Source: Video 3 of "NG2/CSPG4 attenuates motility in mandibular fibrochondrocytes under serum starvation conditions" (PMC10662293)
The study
The authors ask what the transmembrane proteoglycan NG2/CSPG4, which binds type VI collagen, does in the migration of cells from mouse jaw-joint cartilage. They compare control and NG2/CSPG4 knockout cells, with serum and under serum starvation.

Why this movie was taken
It is one of four movies of the gap migration assay (control or knockout, with or without serum). By its number, this one shows primary mandibular fibrochondrocytes from NG2/CSPG4 knockout mice in serum-supplemented medium. Cells were grown in a culture insert, which was lifted out to leave a cell-free gap. Single-panel phase contrast, with no fluorescent marker. The methods give one image every 15 min for 24 h; the file has 101 frames. No clock or scale bar is visible in the two frames seen. The methods describe mitomycin C to block proliferation, but these movies are cited with the experiment before that treatment, so it was probably not used here.

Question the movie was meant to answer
How do knockout cells beside the gap behave over 24 h with serum, and how much does the cell-free area change?

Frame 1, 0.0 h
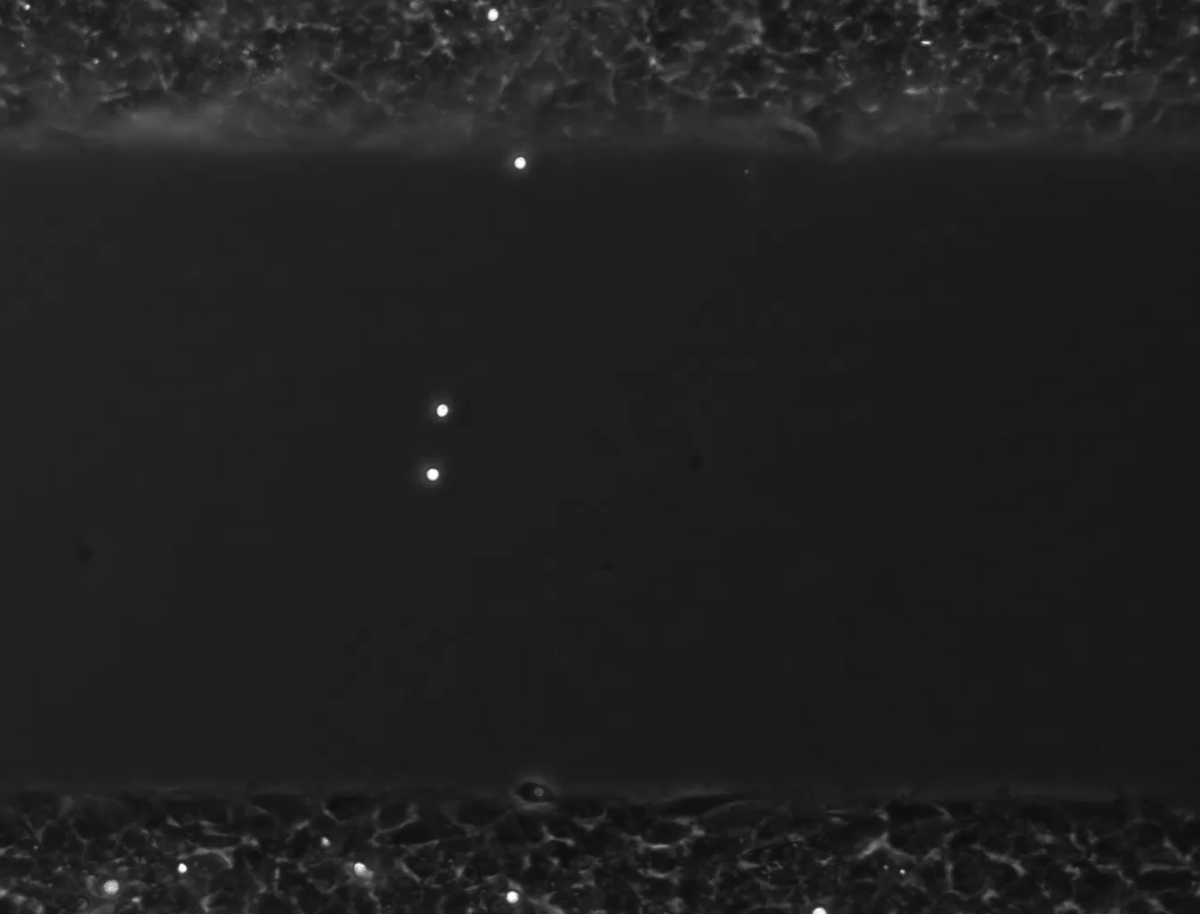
Two confluent sheets of fibrochondrocytes, the cells that build and maintain the matrix of jaw-joint cartilage, face each other across bare substrate where the insert wall stood. Phase contrast outlines the packed cells with bright borders. Neighbours restrain one another inside each sheet, but the cells at its edge have a free side. In other mesenchymal cells, a free side lets Rac-driven actin push out a lamellipodium, integrins grip the substrate and myosin pulls the body forward, while serum supplies growth factors and adhesive proteins that promote this.

NG2/CSPG4 normally spans the membrane, binding type VI collagen outside and, in other cells, connecting to integrin and Rho-family signalling. These cells presumably lack it, so the movie tests whether they can still invade the gap with serum present. Division is probably not blocked, so it could add to any closure.

Migration has not visibly begun. Both margins are still nearly straight, as the insert left them, and no protrusions reach far into the gap. Cells along one margin lie stretched parallel to it; the other carries a hazy rim, perhaps cells and matrix heaped against the wall and out of focus. The few round, refractile bodies in the gap are probably loose or dying cells, not migrants.

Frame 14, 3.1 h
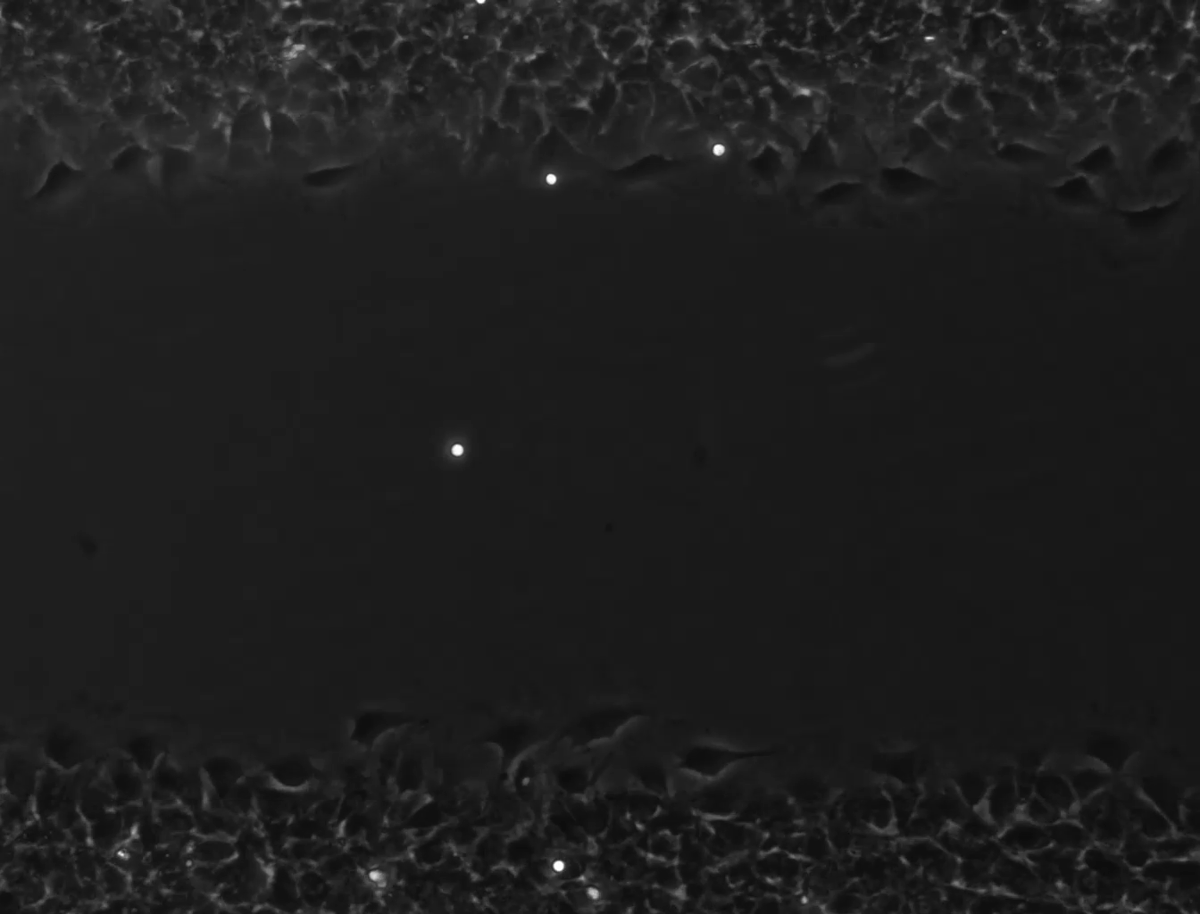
The knockout cells have started to invade the gap, so, if this is the genotype shown, NG2/CSPG4 is not needed to start migration with serum present. Whether its loss alters speed requires the control movie. A few cells emerge from the hazy-rimmed margin within the first hour; by about 2 h both margins are irregular, and the gap has since narrowed by roughly an eighth, slowly at first and faster in the last hour.

The hazy rim gives way to separate, flattened cells, supporting the idea that cells heaped against the insert wall are settling and spreading onto the substrate. Part of this early advance is therefore probably spreading rather than travel. Front cells have tapered or angular bodies, many still lying along or oblique to the margin, so they are not yet uniformly polarized into the gap. Thin lamellipodia probably extend ahead of them, but contrast is too low to be sure.

Most leaders stay close to the sheet, and no clear divisions appear, so movement and spreading best explain the advance. The round bodies shift abruptly or vanish, as loose cells would.

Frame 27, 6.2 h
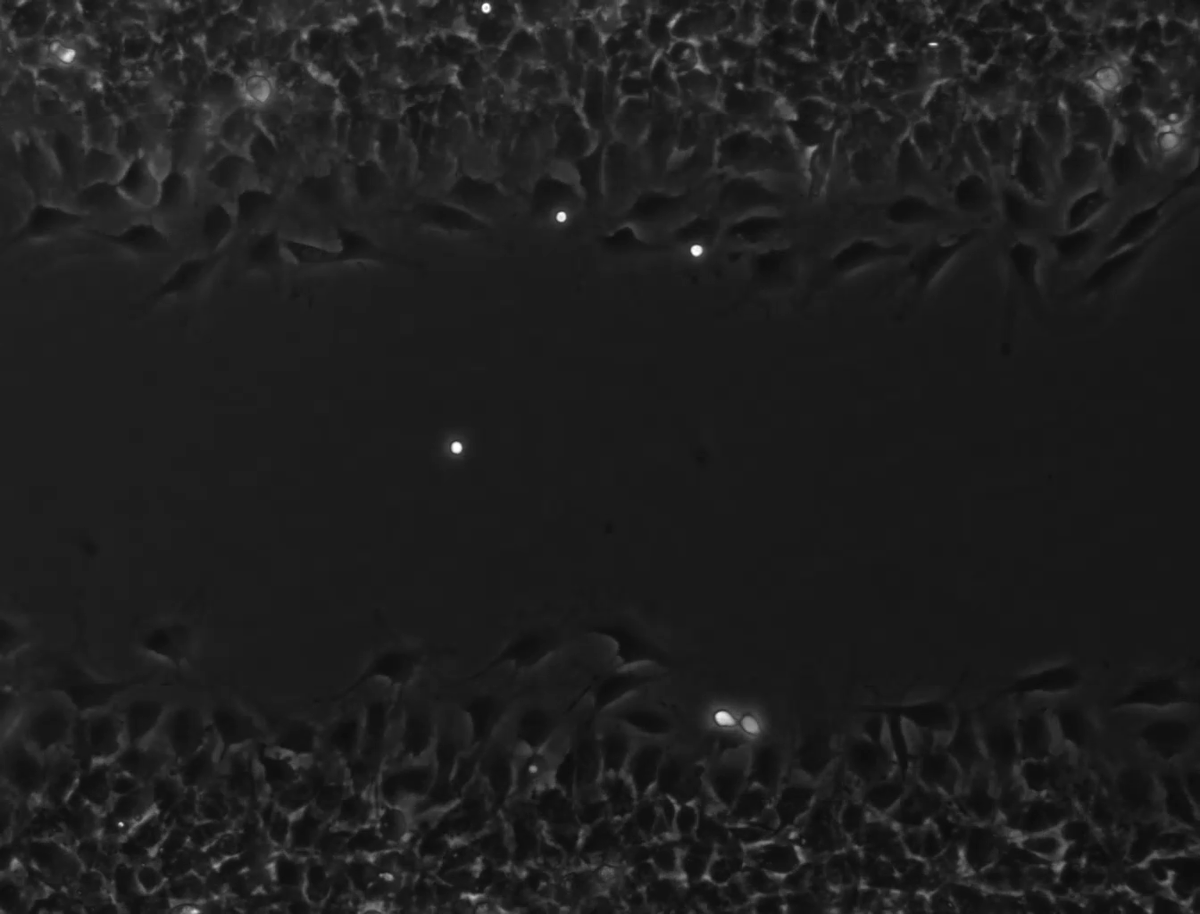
The knockout cells are now advancing as a loose sheet rather than only spreading at its edge: the gap has lost about a quarter of its 3.1 h width, with both margins contributing steadily. Several rows back, cells have become larger and better separated, many elongated toward the gap. Departing front cells have probably relieved crowding, letting followers spread and polarize. Some leaders point obliquely into the gap and a few stand slightly apart, but others still lie along the margin, so guidance remains uneven.

Division now adds to this movement. A tapered front cell rounds up by 5.8 h and is a bright pair by 6.2 h, very likely a mitosis, which fits the absence of mitomycin C. Similar refractile cells in the opposite sheet may also be dividing. These are too few to explain the advance, so migration and spreading still dominate.

Not all round bodies behave as loose cells: two move forward with the margin, probably carried by front cells, while one in the gap stays put.

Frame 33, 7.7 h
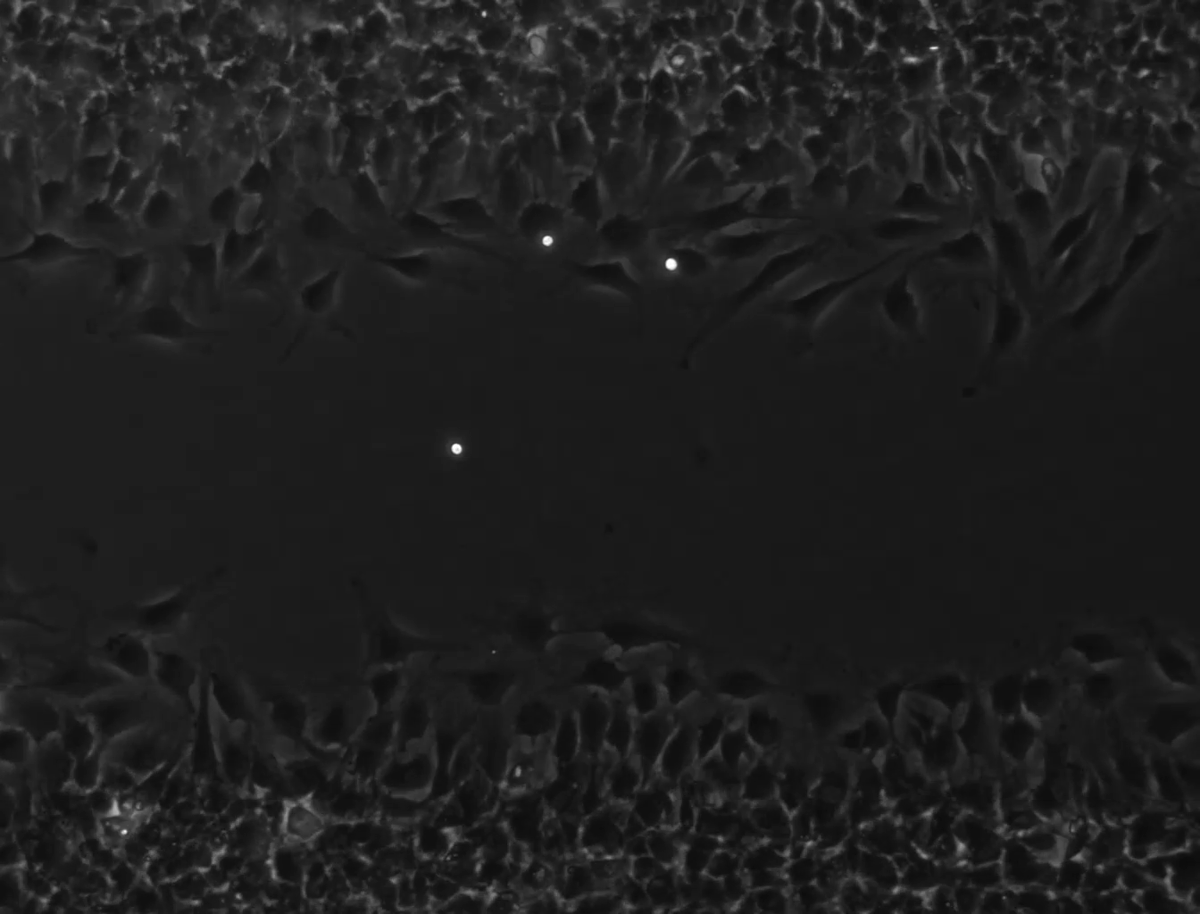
Protrusion now clearly precedes body movement in the knockout cells. One leader already held a long, thin process into the gap at 6.2 h; its tip creeps forward while its body moves farther, shortening the distance between them. The process has probably formed adhesions at its tip, with myosin contraction drawing the body up behind. A neighbour extends a similar process, and nearby cells become spindle-shaped and line up in oblique streams, perhaps through contact guidance. NG2/CSPG4 is therefore not essential for this polarized, mesenchymal-style movement, if the genotype is as presumed.

The gap loses roughly another sixth of its 6.2 h width, and both sheets contribute: the one with these streams supplies little more than half of the advance, while the opposite one fills in a recessed stretch and sends a few front cells ahead.

The bright pair flattens within about half an hour, confirming division as its daughters respread. Other cells in both sheets round up, become pairs and flatten likewise, so proliferation adds cells behind the front, but the leaders' travel still drives the advance.

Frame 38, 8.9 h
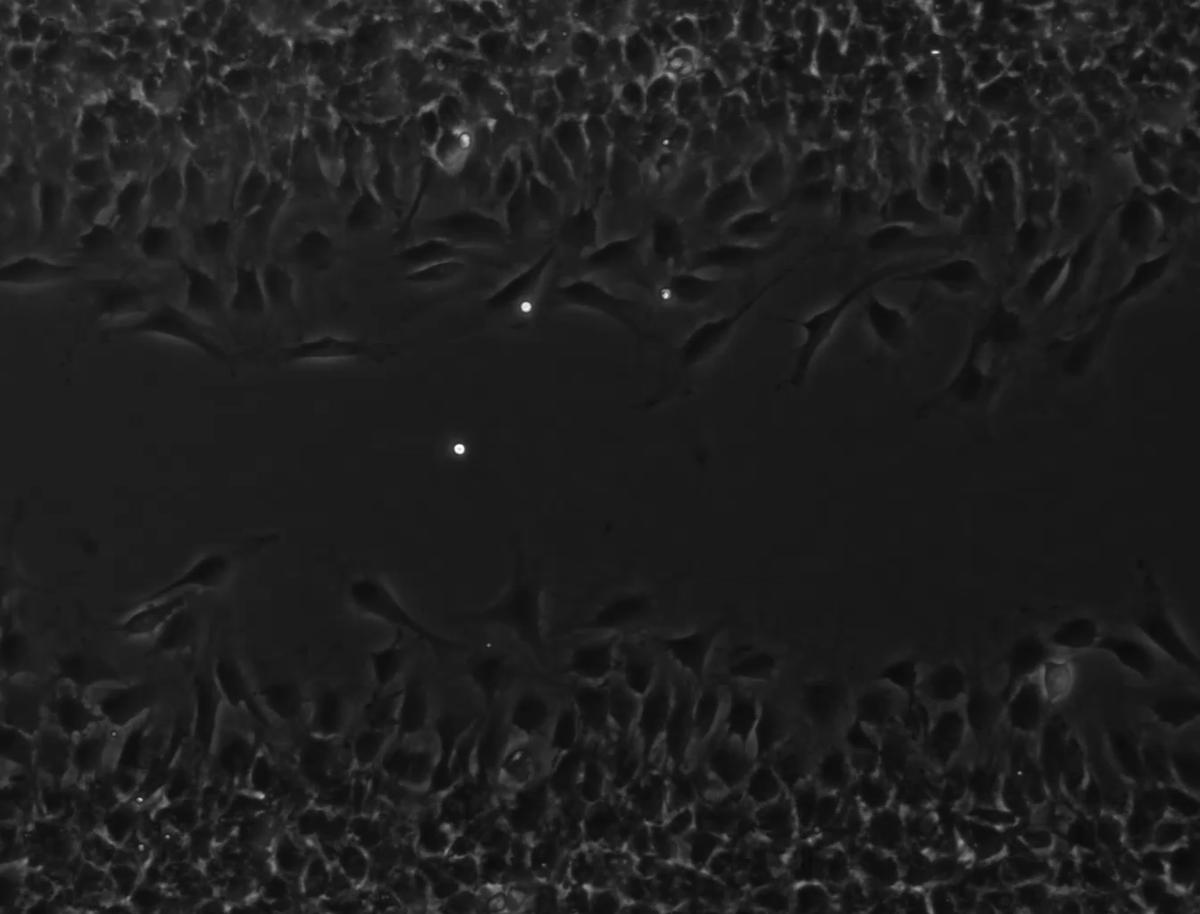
The presumed knockout cells repeat the protrude-and-pull cycle, and the opposite sheet now joins in. One leader's body reaches roughly where its process tip lay at 7.7 h. In the other long-process leader, body and tip both advance, leaving a thin tail. This fits traction on front adhesions while rear adhesions release slowly, a step that often depends on Rho-driven contraction in other cells.

Across the gap, several leaders step ahead of their sheet, two with bulky fronts and trailing tails, so tight neighbour contact is not needed for advance. Steering remains imperfect: one front cell advances, then stretches parallel to the margin, while another becomes many-sided before re-extending into the gap. The gap narrows by roughly an eighth of its 7.7 h width.

Division continues: a cell in the opposite sheet rounds by 8.2 h, looks like a pair at 8.4 h and blends into its neighbours by 8.6 h. Other newly rounded cells in both sheets have no visible outcome yet. One round body rides forward with a front cell, supporting attachment; another shrinks and loses refractility, probably a dying cell breaking down.

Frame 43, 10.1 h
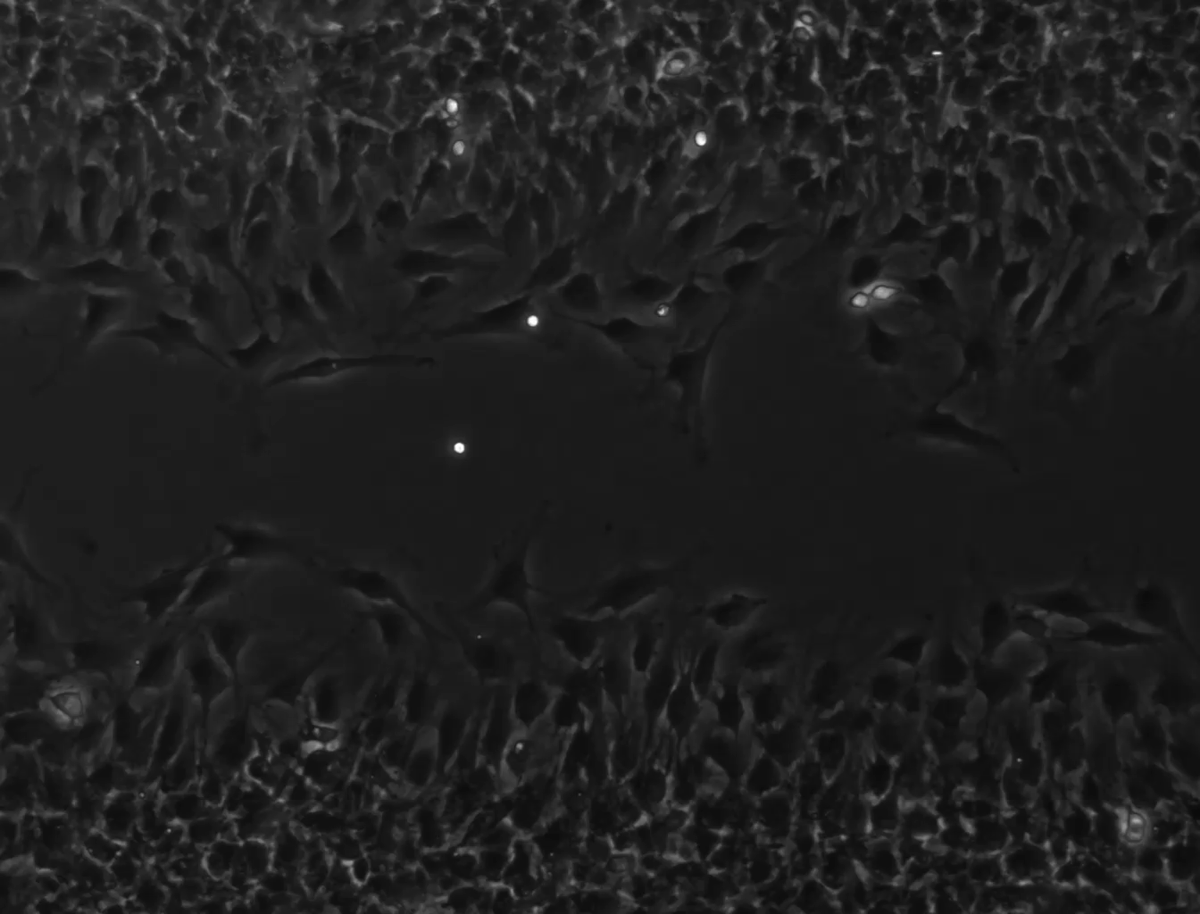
The presumed knockout cells keep closing the gap without slowing, losing about a fifth or more of its 8.9 h width, even though some leaders re-steer or divide rather than travel straight ahead. Many front cells therefore share the advance, and it does not depend on a few leaders. One long-process leader pulls in its tail, broadens and briefly holds two protrusions; the older oblique one dwindles while a new one lengthens straight into the gap. Rac-driven actin has probably built a new front while the old one lost adhesion, so these cells can reorient without NG2/CSPG4, if the genotype is as presumed.

The neighbouring leader thins by 9.4 h, rounds up nearer its sheet by 9.6 h and is a pair by 9.8 h. Its division costs ground for now, as adhesions loosen and the body withdraws, leaving a recess in the margin. A third leader moves well ahead, then lies parallel to the margin.

The rounded cell near the opposite front also divided, its daughters flattening by about 9.4 h. Further pairs in both sheets show proliferation continuing, though some refractile bodies could be dying cells.

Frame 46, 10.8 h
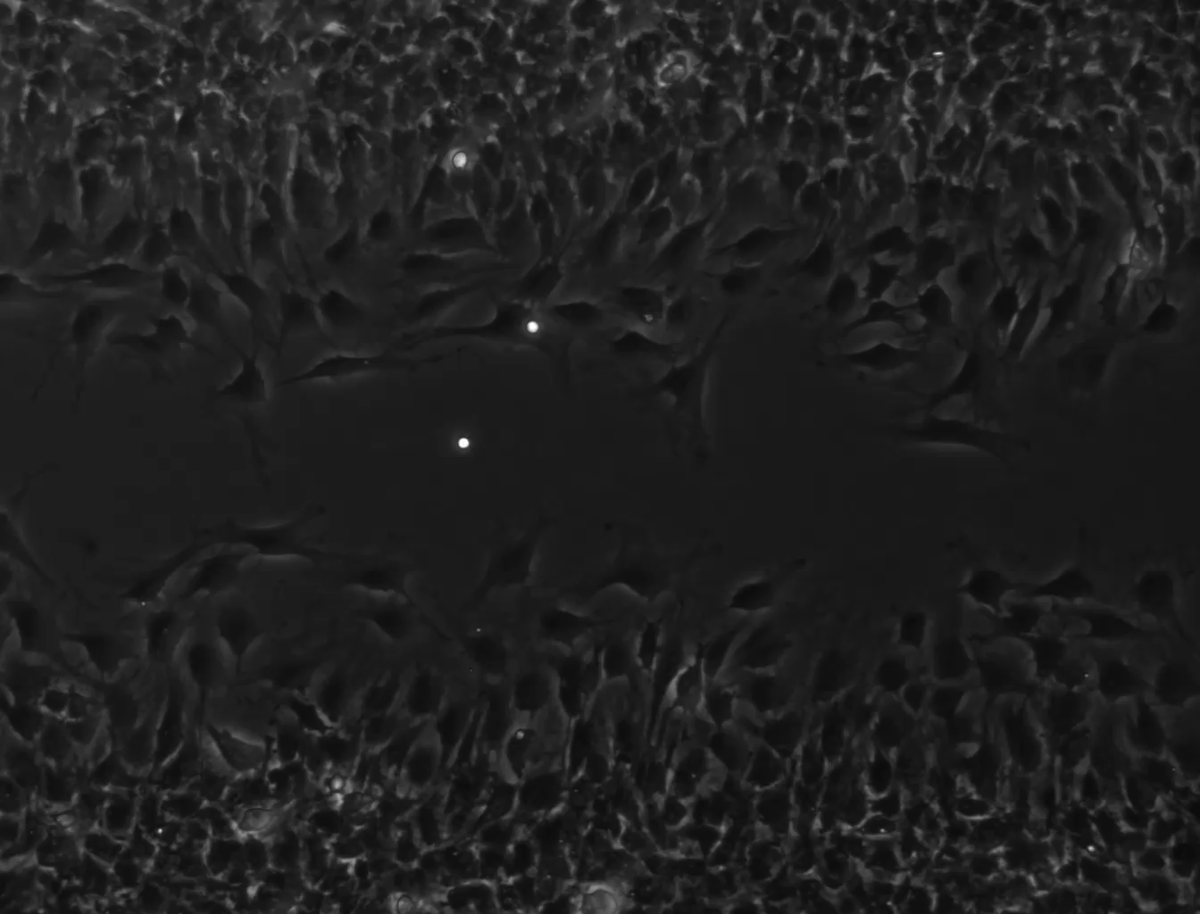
The presumed knockout cells keep up a steady advance: the gap loses about an eighth of its width in this short interval, shared about equally by the two sheets. On one side front cells step forward and shallow recesses fill, while several opposite leaders lie along the margin or barely move. One leader there does progress: its body broadens and moves up behind its long process, whose tip also creeps ahead, so front adhesion and traction still work. Another leader's equally long process makes almost no net gain, so a protrusion alone does not ensure travel; its grip may be weak or its rear slow to release.

Division completes quickly. A bright pair behind one front respreads from about 10.3 h, and in the opposite sheet a round cell becomes two by 10.3 h and flattens by 10.8 h. Another cell near the first front divides similarly. Daughters re-adhere readily without NG2/CSPG4, if the genotype is as presumed. One small refractile body instead shrinks away with no visible daughters, probably a dying cell.

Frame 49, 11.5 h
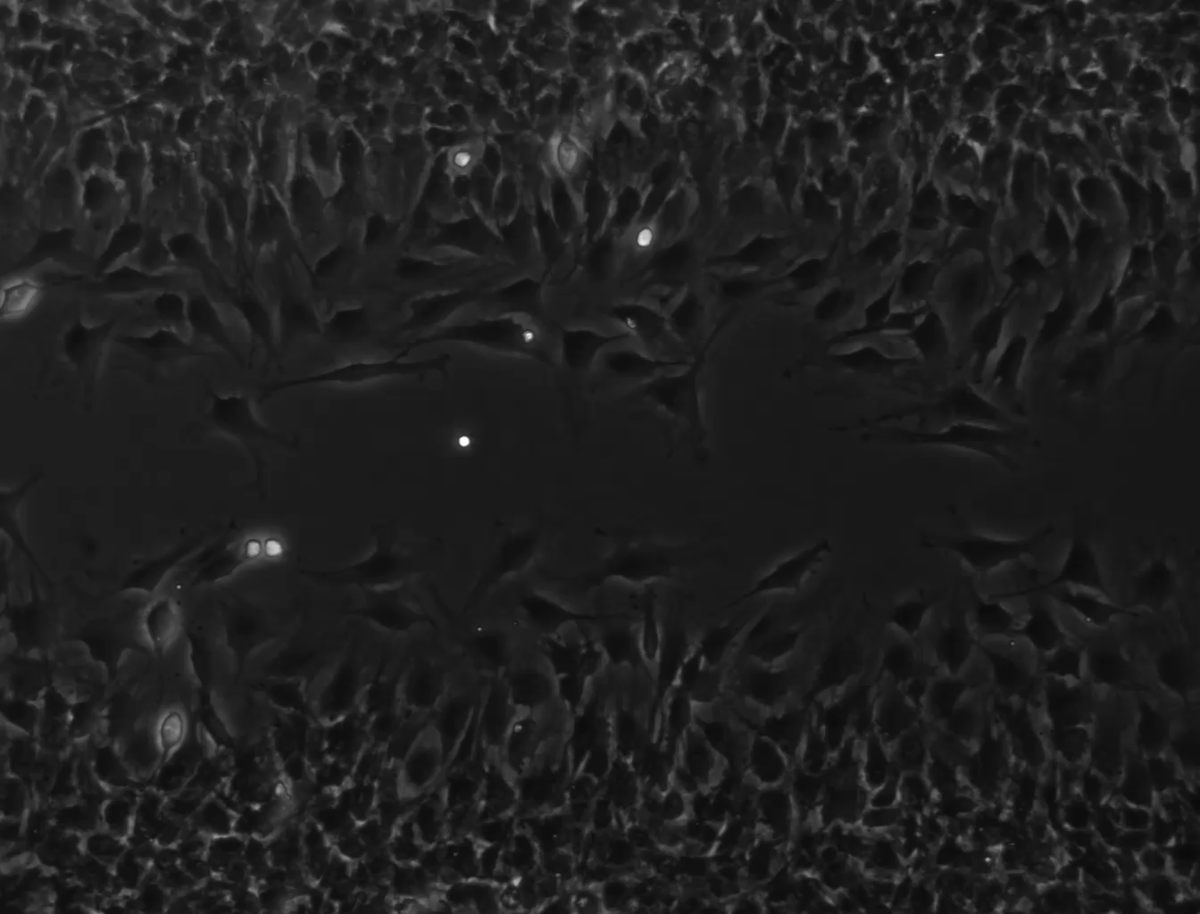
The presumed knockout cells still gain ground at an undiminished pace, the gap losing about a sixth of its 10.8 h width, with travel and division both active at the front. The leader that progressed before brings its body well forward while its process tip barely advances, shortening the process as traction on a held front adhesion would, and starts a second protrusion to one side. The stalled leader still hardly moves and keeps a tail attached toward its sheet, which favours slow rear release over weak front grip. Across the gap, several front cells step forward or stretch obliquely.

One front cell there, stretched along the margin at 10.8 h, contracts by 11.0 h, rounds by 11.3 h and is a pair by 11.5 h. The daughters separate along its former long axis; in other cells, retraction fibres are thought to orient the spindle this way, though feedback between spindle and cortex can also do so without them [PMC7521479]. Another bright pair deeper in that sheet respreads by 11.3 h, while further cells in both sheets are newly rounded, probably entering mitosis. Proliferation adds cells here, but its share of closure cannot be separated from migration.

